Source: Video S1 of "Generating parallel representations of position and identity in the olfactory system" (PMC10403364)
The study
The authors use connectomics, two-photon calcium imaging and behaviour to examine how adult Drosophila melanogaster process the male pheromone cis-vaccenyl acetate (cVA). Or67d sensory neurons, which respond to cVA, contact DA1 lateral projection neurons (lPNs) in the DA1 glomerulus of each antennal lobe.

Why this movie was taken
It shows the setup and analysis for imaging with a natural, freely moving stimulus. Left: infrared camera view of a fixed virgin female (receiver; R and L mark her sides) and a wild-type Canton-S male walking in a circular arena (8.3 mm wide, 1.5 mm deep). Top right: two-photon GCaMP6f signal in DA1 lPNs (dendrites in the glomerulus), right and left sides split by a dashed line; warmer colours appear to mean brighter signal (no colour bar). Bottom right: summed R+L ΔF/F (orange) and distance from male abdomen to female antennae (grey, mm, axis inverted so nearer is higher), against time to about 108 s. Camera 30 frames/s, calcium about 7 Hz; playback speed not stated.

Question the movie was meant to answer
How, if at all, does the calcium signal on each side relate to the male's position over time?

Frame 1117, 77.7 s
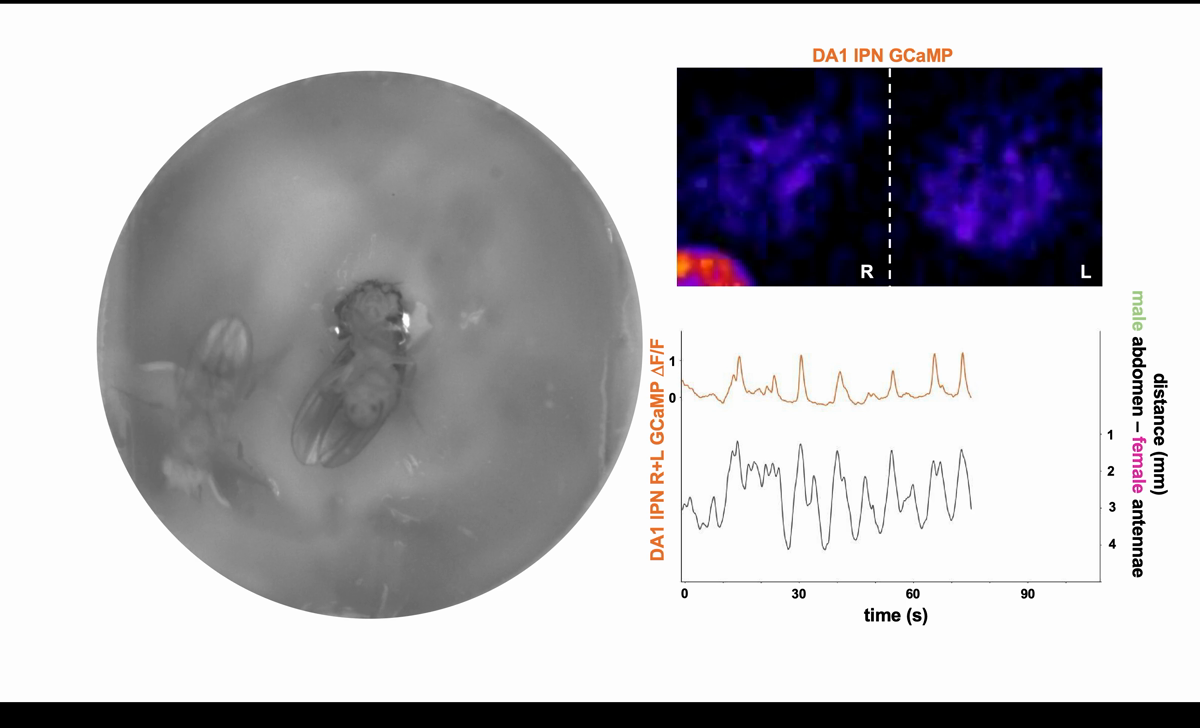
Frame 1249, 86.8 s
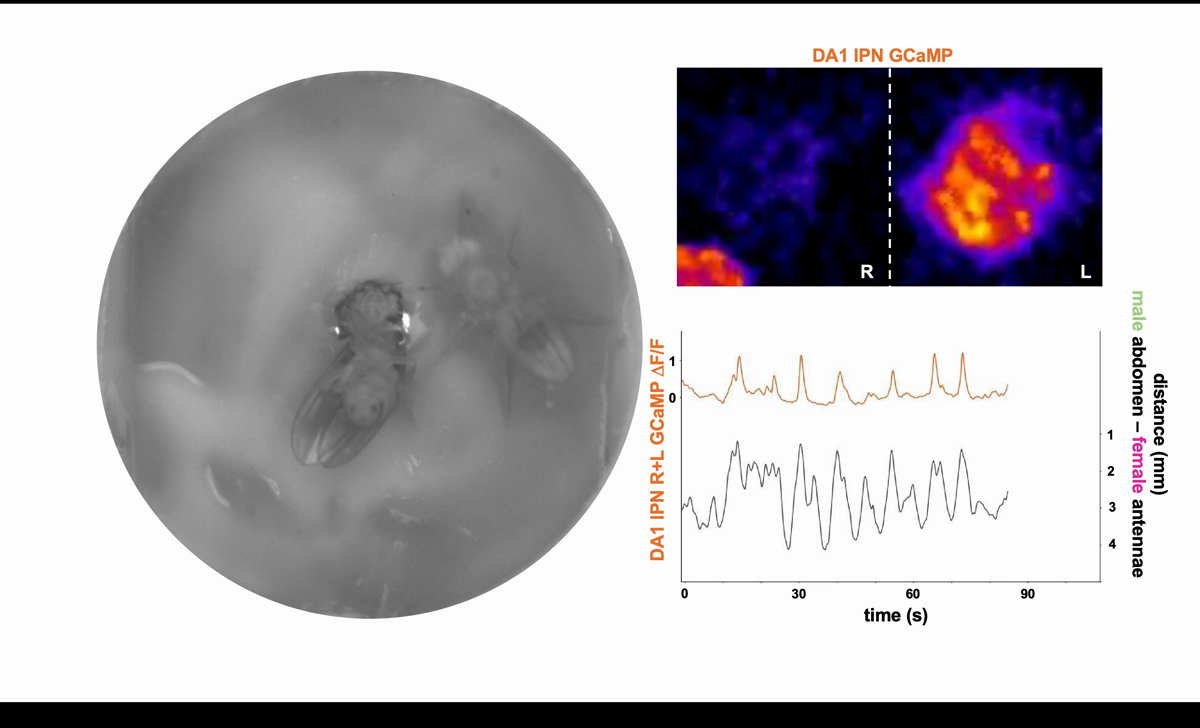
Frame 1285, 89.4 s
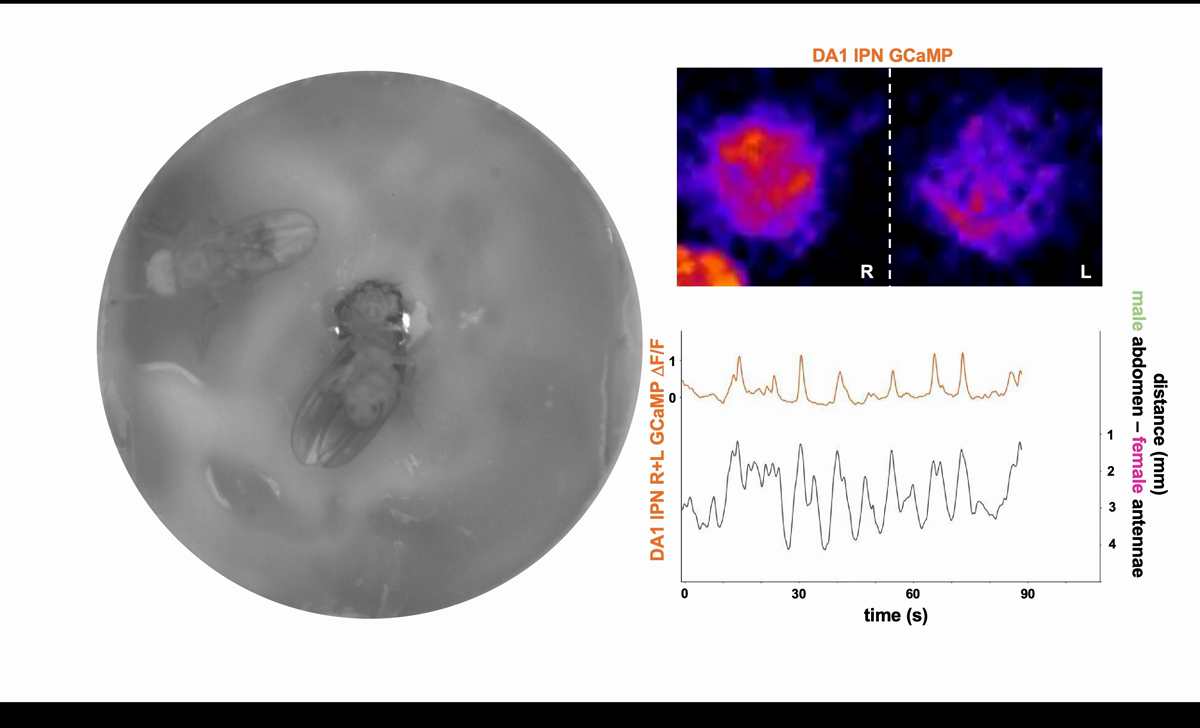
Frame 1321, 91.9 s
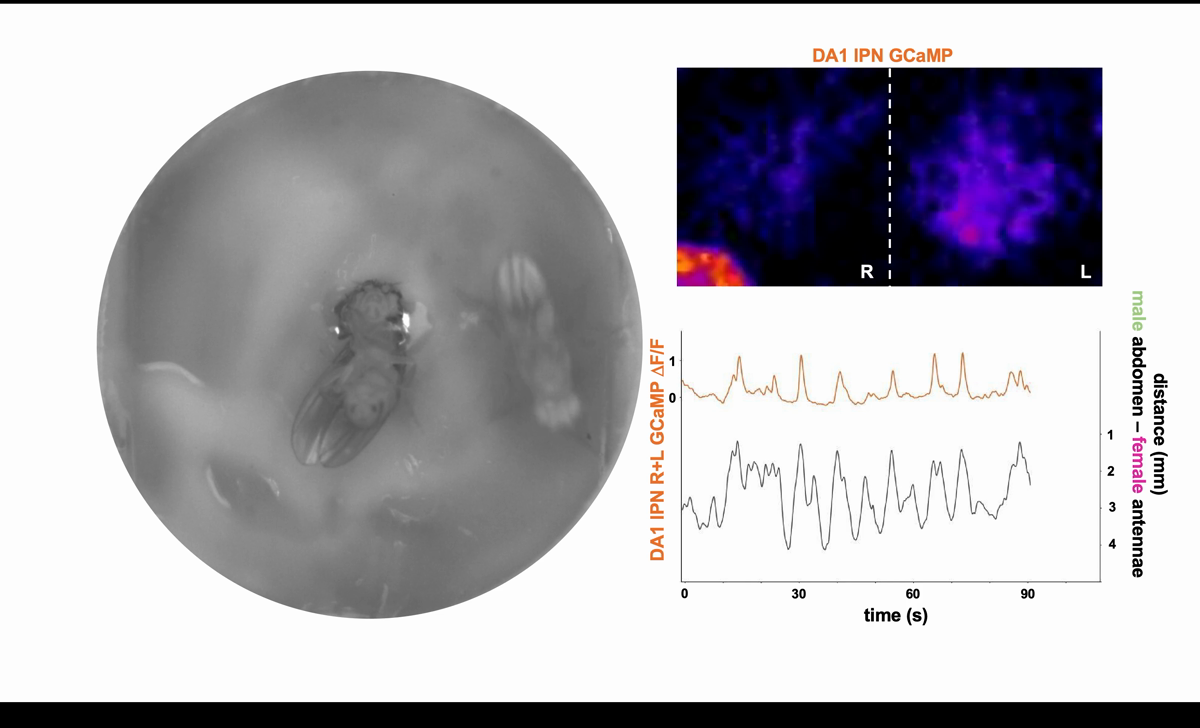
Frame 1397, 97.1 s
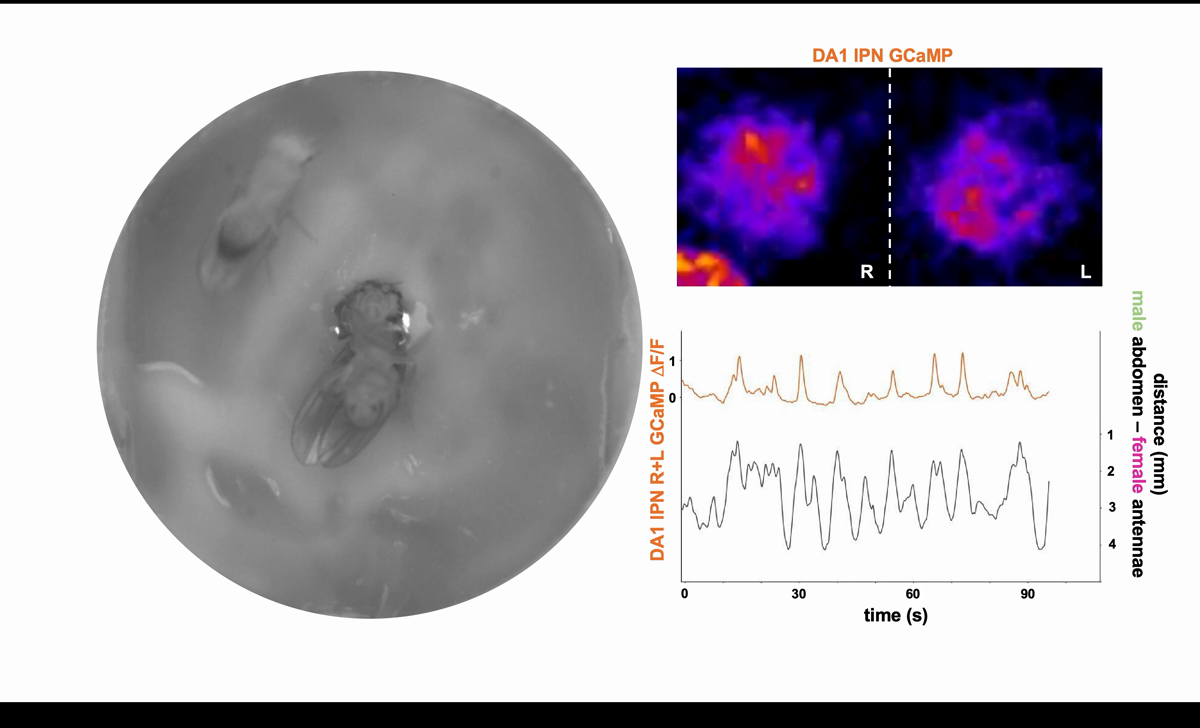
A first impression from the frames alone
The unfavoured lobe seems to dim below its own resting glow while the other fires. Seen: the right glomerulus is moderately visible at 86.4 s and nearly dark at 86.8 s as the left flares, while the adjacent putative cell bodies stay bright. The notes record the reverse at about 90-91 s and a right dip at 45-46 s. Inference: a weaker stimulus on one side could leave that lobe at rest but would not push it below rest. Opposite-sign changes therefore point to active contralateral inhibition, or to withdrawal of ongoing sensory drive. The signals are close to the noise floor.

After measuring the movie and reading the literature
One smell centre dims as its twin fires
Once in this movie, a pheromone-sensing centre in the female fly's brain went abruptly darker as its partner on the other side lit up; this fits the cross-brain inhibition the paper demonstrates, but it happened in only one of four clean cases and the centre was no darker than at its ordinary low moments.

A fly can tell where a male is by comparing its two antennae. The first reader noticed that when one DA1 glomerulus lights up, the other seems to go darker than at rest, and suggested inhibition across the brain.

The answer is mostly no for this movie as a rule. I converted the colours back to intensity and measured both lobes. In most bursts both lobes fire: only 6 of 15 left bursts and 2 of 10 right bursts were one-sided. Setting aside those in which the weaker lobe was still recovering from its own burst leaves four, and one of these four shows a clear dip. Across the movie the right lobe is, if anything, slightly brighter when the left is active.

The one clear case is real. At 86.6-87.2 s the right lobe fell from about 31 to 15-20 units while the left rose from 57 to 130. Noise is about 3 units. The whole lobe dimmed, the image did not shift sideways and the cell bodies stayed bright. No level-matched quiet window, of 22 overlapping ones, showed so large a fall. But the lobe had been a little above rest and dropped into its ordinary low range: 5% of quiet windows after 80 s, and 14% of all, are as low. So 'below its own resting glow' is not established. The 90 s dip sits on the tail of the left lobe's own burst. At 45 s the right lobe rose slightly during the left burst and dimmed only as that burst ended, when the cell-body signal was also drifting.

My first onset-aligned average looked highly significant but was contaminated by such recoveries. The corrected one is marginal (n=3, p=0.035) and rests wholly on 86.6 s.

The paper already reports the mechanism and tests it far better. il3LN6, a GABAergic neuron driven mainly by the opposite antenna, inhibits DA1 lPNs; silencing it reduces the left-right difference; with the near antenna blocked, lPN signal falls below baseline. With both antennae intact a few individual points lie below zero, but the averages stay positive. For the walking male it plots the sum and difference of the lobes, not each alone. Contralateral inhibition of third-order neurons was reported earlier.

What is seen is one abrupt dimming in one fly. Its cause is untested here: published inhibition is my best guess (about 50%), loss of weak ongoing drive the main rival (about 30%). The other two movies hold no calcium imaging. Separating the sides in the six original recordings, matching for each lobe's own recent bursts, would settle it.

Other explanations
(a) Withdrawal of ongoing drive: about 30%. For: the male was at left rear and the right glow (31-35) was above its male-in-rear median of 20.6, and the fall ends in the ordinary quiet range. Against: the left is rising as the male advances, and the fall is abrupt. Not separable here. (b) Chance, from picking the most striking of several bursts: about 13%. For: 1 of 4 clean bursts. Against: larger than all 22 matched windows, though these are few and overlapping. (c) Undershoot after the lobe's own burst: likely main cause of the 90 s dip and of three aligned left-burst events (70.7, 91.0, 97.4 s); right minima of 12-15 follow its own bursts at 58.6, 68.6, 75.7, 89.5 and 100.4 s. The paper's traces also undershoot at offset. Cannot explain 86.8 s, with no preceding right burst. (d) Axial motion: about 5% at 86.8 s (cell bodies steady, but they sit in one corner); more plausible at 46-47 s, when they fell from about 128 to 102-113. (e) Display scaling or clipping: about 2%; cell bodies do not dim and very few glomerular pixels sit at the floor at 86.8 s.

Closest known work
PMC10403364 (opened; the source and nearest): same neurons, stimulus and mechanism, with antennal block and il3LN6 silencing. Left as new: only a single-event, per-side dip with both antennae intact and a walking male, seen in 1 of 4 clean bursts. PMC6629933 (opened, passages): contralateral inhibition, including to cVA, in third-order ventrolateral protocerebrum neurons after removal of one antenna; other neurons, attributed to the lateral horn. It cites Gaudry et al. 2013 for 30-50% stronger ipsilateral PN activation (not opened). Other hits seen as abstracts only.

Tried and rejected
First onset-aligned average (-10.9 units, n=6 left bursts, 0 of 5,000 shuffles as low): rejected, since three of six followed a right burst and shuffles were not matched for that. The n=2 right-burst average (-27) is rejected for the same reason. Repeated with own bursts excluded and level-matched nulls: left bursts n=3, mean -3.0 versus null +0.9, p=0.035, carried entirely by 86.6 s (the other two are +3.1 and +1.0); right bursts n=1, -3.7, p=0.09. Windows overlap, so p values are optimistic. Position-matched comparison (male at left rear): right 18.6 with left active (8 frames) versus 21.2 with left quiet (76 frames), too few. Lagged correlation weak. Seven other colour maps fit worse. Limits: male tracking often locked to the head rather than the abdomen; kept frames sample 4.8 Hz, below the 7 Hz imaging; no raw counts.

